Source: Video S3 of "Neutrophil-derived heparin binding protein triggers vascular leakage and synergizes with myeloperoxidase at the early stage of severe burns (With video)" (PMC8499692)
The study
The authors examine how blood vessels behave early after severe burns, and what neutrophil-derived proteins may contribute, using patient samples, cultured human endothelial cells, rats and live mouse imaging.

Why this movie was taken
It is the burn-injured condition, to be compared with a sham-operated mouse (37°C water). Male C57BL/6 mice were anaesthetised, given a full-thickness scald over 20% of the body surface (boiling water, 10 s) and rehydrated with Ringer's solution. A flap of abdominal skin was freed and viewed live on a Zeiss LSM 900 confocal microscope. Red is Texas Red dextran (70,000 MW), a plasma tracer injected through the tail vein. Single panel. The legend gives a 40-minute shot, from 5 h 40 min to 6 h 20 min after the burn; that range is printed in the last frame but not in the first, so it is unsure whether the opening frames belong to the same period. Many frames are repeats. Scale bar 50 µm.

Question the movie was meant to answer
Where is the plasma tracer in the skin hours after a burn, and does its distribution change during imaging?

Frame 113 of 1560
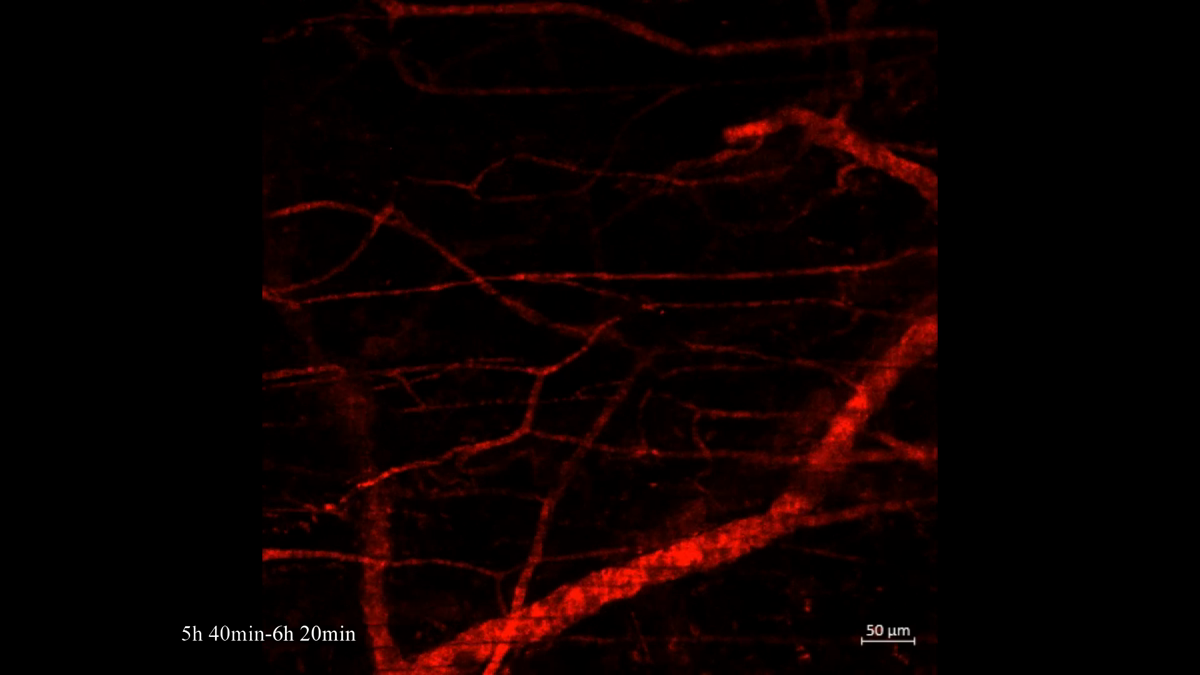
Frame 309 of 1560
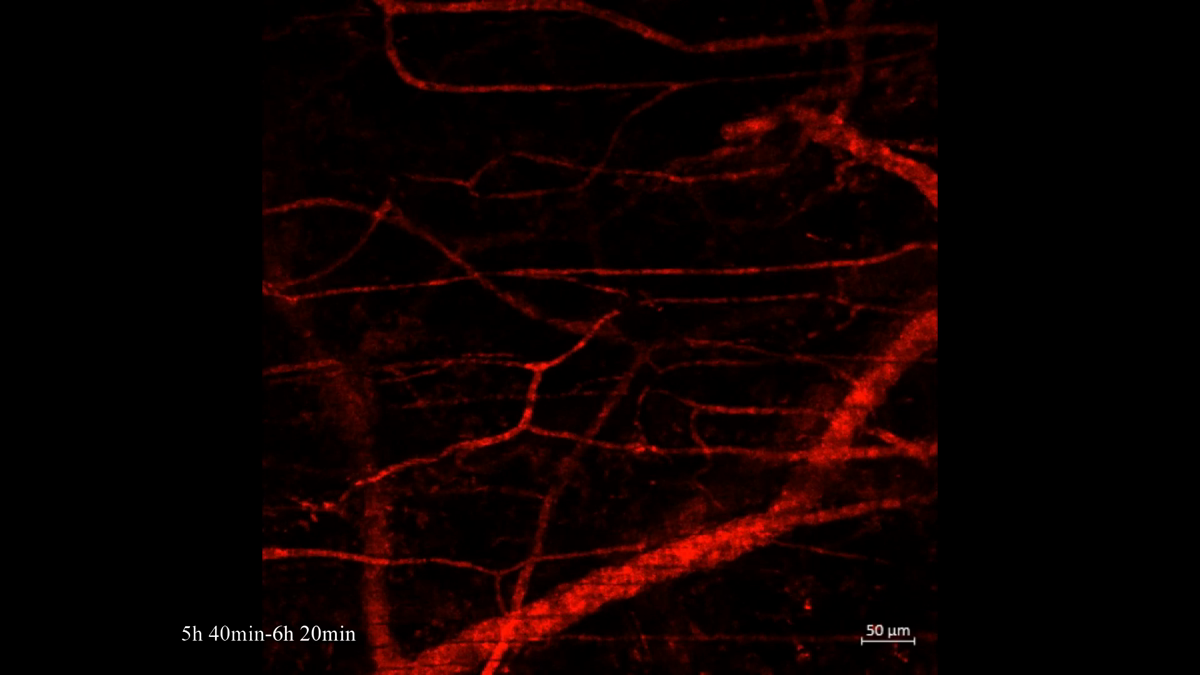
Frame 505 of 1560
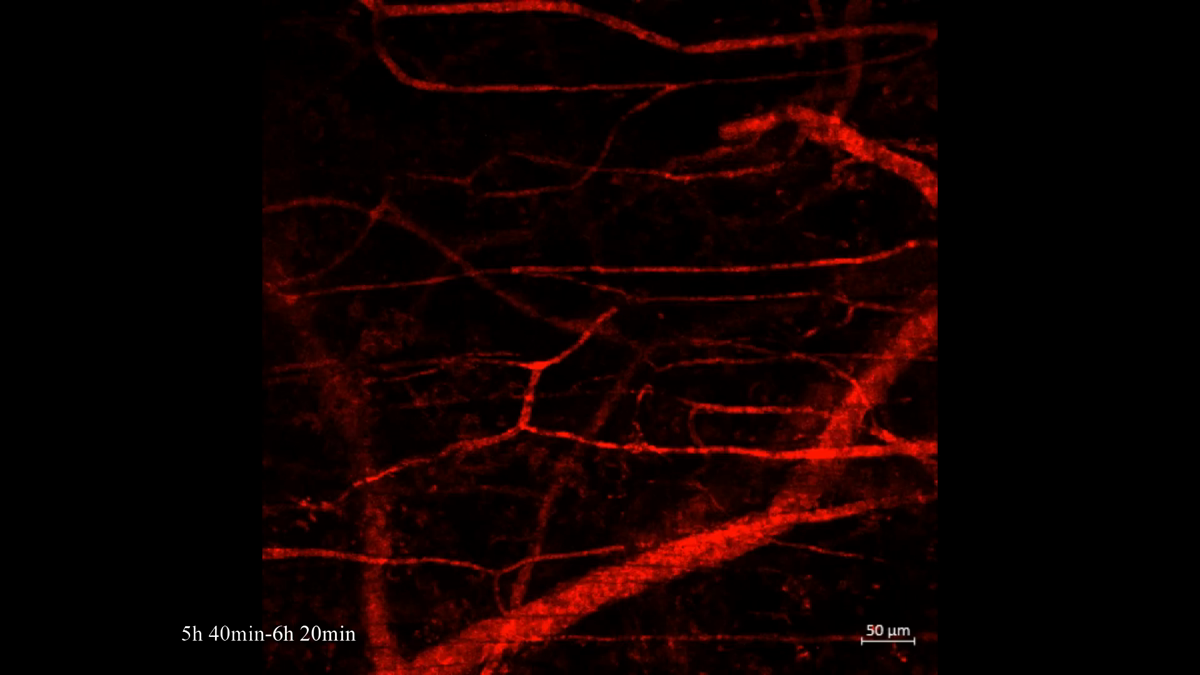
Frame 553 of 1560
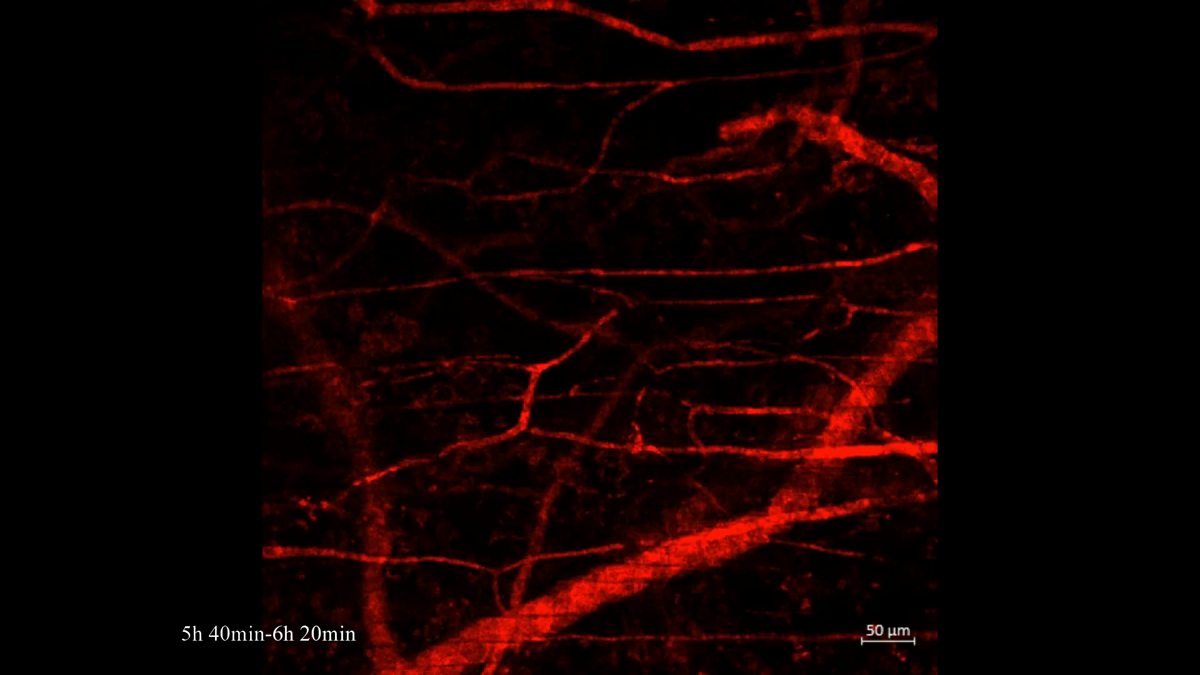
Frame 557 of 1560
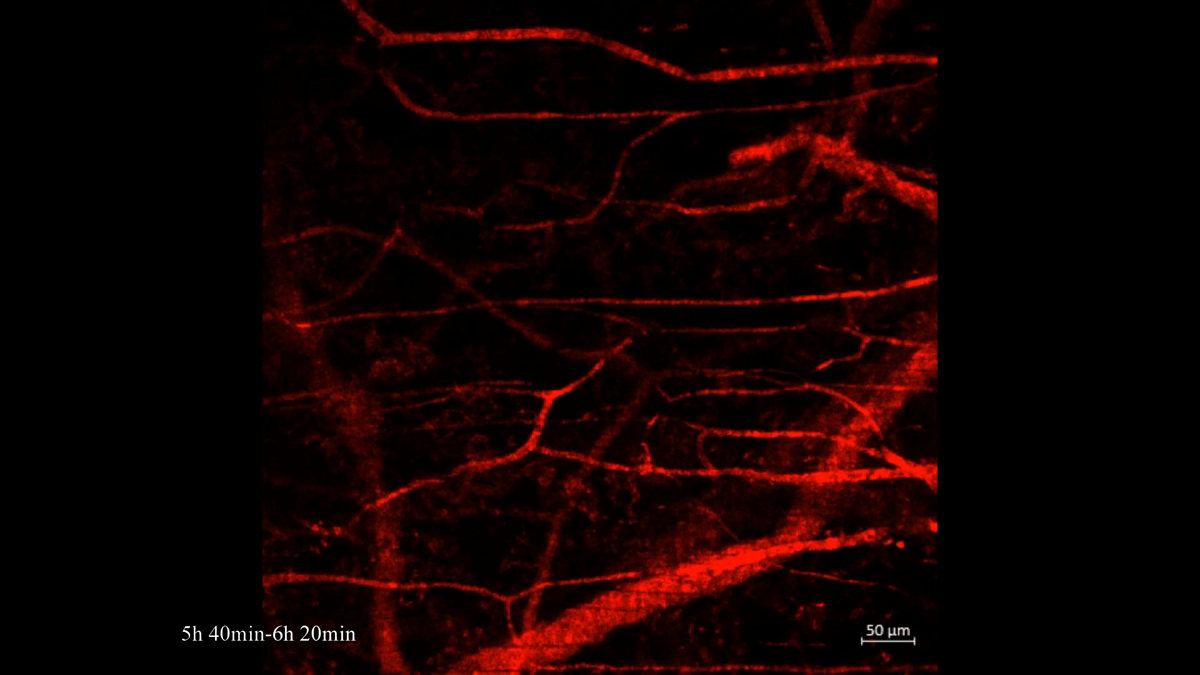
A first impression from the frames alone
Dextran build-up looks accelerating rather than linear, while the vessels supplying it do not brighten. Seen: the notes record similar fractional rises per roughly 200 frames (about a third, a half, 60%, a half, then 40% and a third to a half), reaching about twelvefold, while the trunk stays almost level. Established: a fixed leak from plasma of constant tracer level should give a linear or saturating rise. Inference: roughly constant fractional growth means the absolute gain per minute increases, so the barrier may be failing progressively during the recording. Black-level clipping or display gamma, slow movement of focus into the haze, or light damage from repeated scanning of the dye could give the same curve. The fractions come partly from different spots and from a compressed movie, so the curve shape is provisional.

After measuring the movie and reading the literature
Burn leak grows, but its "acceleration" follows focus
Dye does build up outside vessels in this one burned mouse, but its apparent speeding-up cannot be separated from the tissue moving through focus, because the haze falls in most places at a single change of view, which real leakage would not do.

No z-stack, raw data or equal-light sham is available, so the rate of leakage cannot be settled from this movie of one mouse. The within-segment curve test also came out against me: an exponential fitted better than a line in 188, 162 and 167 of 280 rising tissue tiles in the three uninterrupted stretches. I therefore do not claim that the leak is linear.

What is seen is that plasma tracer accumulates in tissue six hours after a burn. It rises in 6 of 6 patches, 4.4-fold in the named gap and 3.6- to 5.8-fold between the crossing capillary and trunk. The proposed twelvefold rise is not found there. It occurs in 74 of 280 tiles, 61 of which start below three grey levels.

The upward bend is hard to read as biology because the view changes. Around frames 1075-1135, tissue falls in 6 of 6 patches and in 231 of 280 tiles relative to frames 1050-66, while 36 of 40 vessel tiles brighten. Tissue and trunk change smoothly in opposite directions. Loss of dextran from tissue is an unlikely cause of that pattern. A single brightness setting does not explain it either: the darkest percentiles stay put, and equally bright places change by very different factors. Noise falls somewhat, so a simultaneous gain change remains possible, and 24 tiles go up. Movement through the optical section is the best inference; that it is axial, and whether swelling, sagging or the operator caused it, is untested.

The premise that supplying vessels stay level also fails: 3 of 3 measured capillaries brighten, and the trunk first holds, then sinks, jumps and sinks again.

Real worsening survives as a 15% possibility. Late slopes exceed early ones in 231 of 280 tiles, but middle ones in only 156. Over the whole record a line beats an exponential in 190 of 280, though the step itself helps to produce that result. Other leak movies disagree: the second half holds 34% of the rise with MPO and 51-60% with HBP. There is no second burn movie, and sham is too clipped to quantify.

The paper shows leakage in stills and movies; I found no curve in the passages read or its six figures, and supplementary images could not be opened. The nearest opened study, 70 kDa dextran in electroporated mouse skin, found near-linear accumulation over 40 minutes even with increasing modelled wall permeability. So shape alone would not identify mechanism. What remains is reported leakage plus a curve confounded by focus.

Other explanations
1. Progressive barrier failure: about 15%. For: 231 of 280 tiles steeper late than early; convex within segments in most tiles. Against: late exceeds middle in only 156 of 280; whole record linear in 190 of 280; plane and supply both change. A linear curve would not exclude it (PMC4368817).
2. More tracer delivered by capillaries that fill or brighten: about 8% as main cause. For: 3 of 3 capillaries brighten 2.4-5.8x. Against: other vessels blur or fade at the same time.
3. Clipping, gamma or gain as main cause: about 5%. Clipping inflates folds (61 of the 74 twelvefold tiles start below 3) but did not mimic exponential growth in the control; gamma untestable; a small gain change at 1110 is possible.
4. Light damage from repeated scanning: untestable; no unscanned or dose-matched field.
5. Dye taken up by cells: rings and dots appear in the gap; contribution not measured.

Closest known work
Nearest opened: PMC4368817 (passages). 70 kDa dextran in mouse skin after electroporation: almost linear tissue rise over 40 min, modelled with delayed, linearly increasing then constant wall permeability. Same tracer size, tissue and duration; different injury, with background subtraction and controls. What is left as new: only a provisional curve shape at about 6 h after a burn in one mouse, which this movie cannot establish.
PMC8499692 (opened, passages, figures): same movie, leakage reported, kinetics not found.
PMC2667331 (opened, passages): mouse ear burn, FITC-dextran leakage ratio 0.55 before, 1.0 just after, 0.8 on day 1; no minute-scale curve at 6 h.
PMC5976979 (opened, passages): Texas Red dextran in cremaster after fMLP; local, episodic leaks.
PMC7187339 (search result only, not opened): motion artefacts in intravital microscopy.

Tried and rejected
Focus-matching late to early frames: best matches were those nearest in time, so no equal-plane comparison. Frame 556 as proof of axial shift: partly sideways movement, and ROI B did not rise (22.8 to 22.2). Uneven playback: rejected. Clipping as sole source of curvature: rejected by control. Single gain/offset change at 1110: rejected as sole cause, not as contributor. p1 in the registered crop: discarded, contaminated by padded edges; unpadded p1 used. Whole-field median as leak measure: mixes vessels and tissue. Sham as quantitative control: clipped, switches channels.

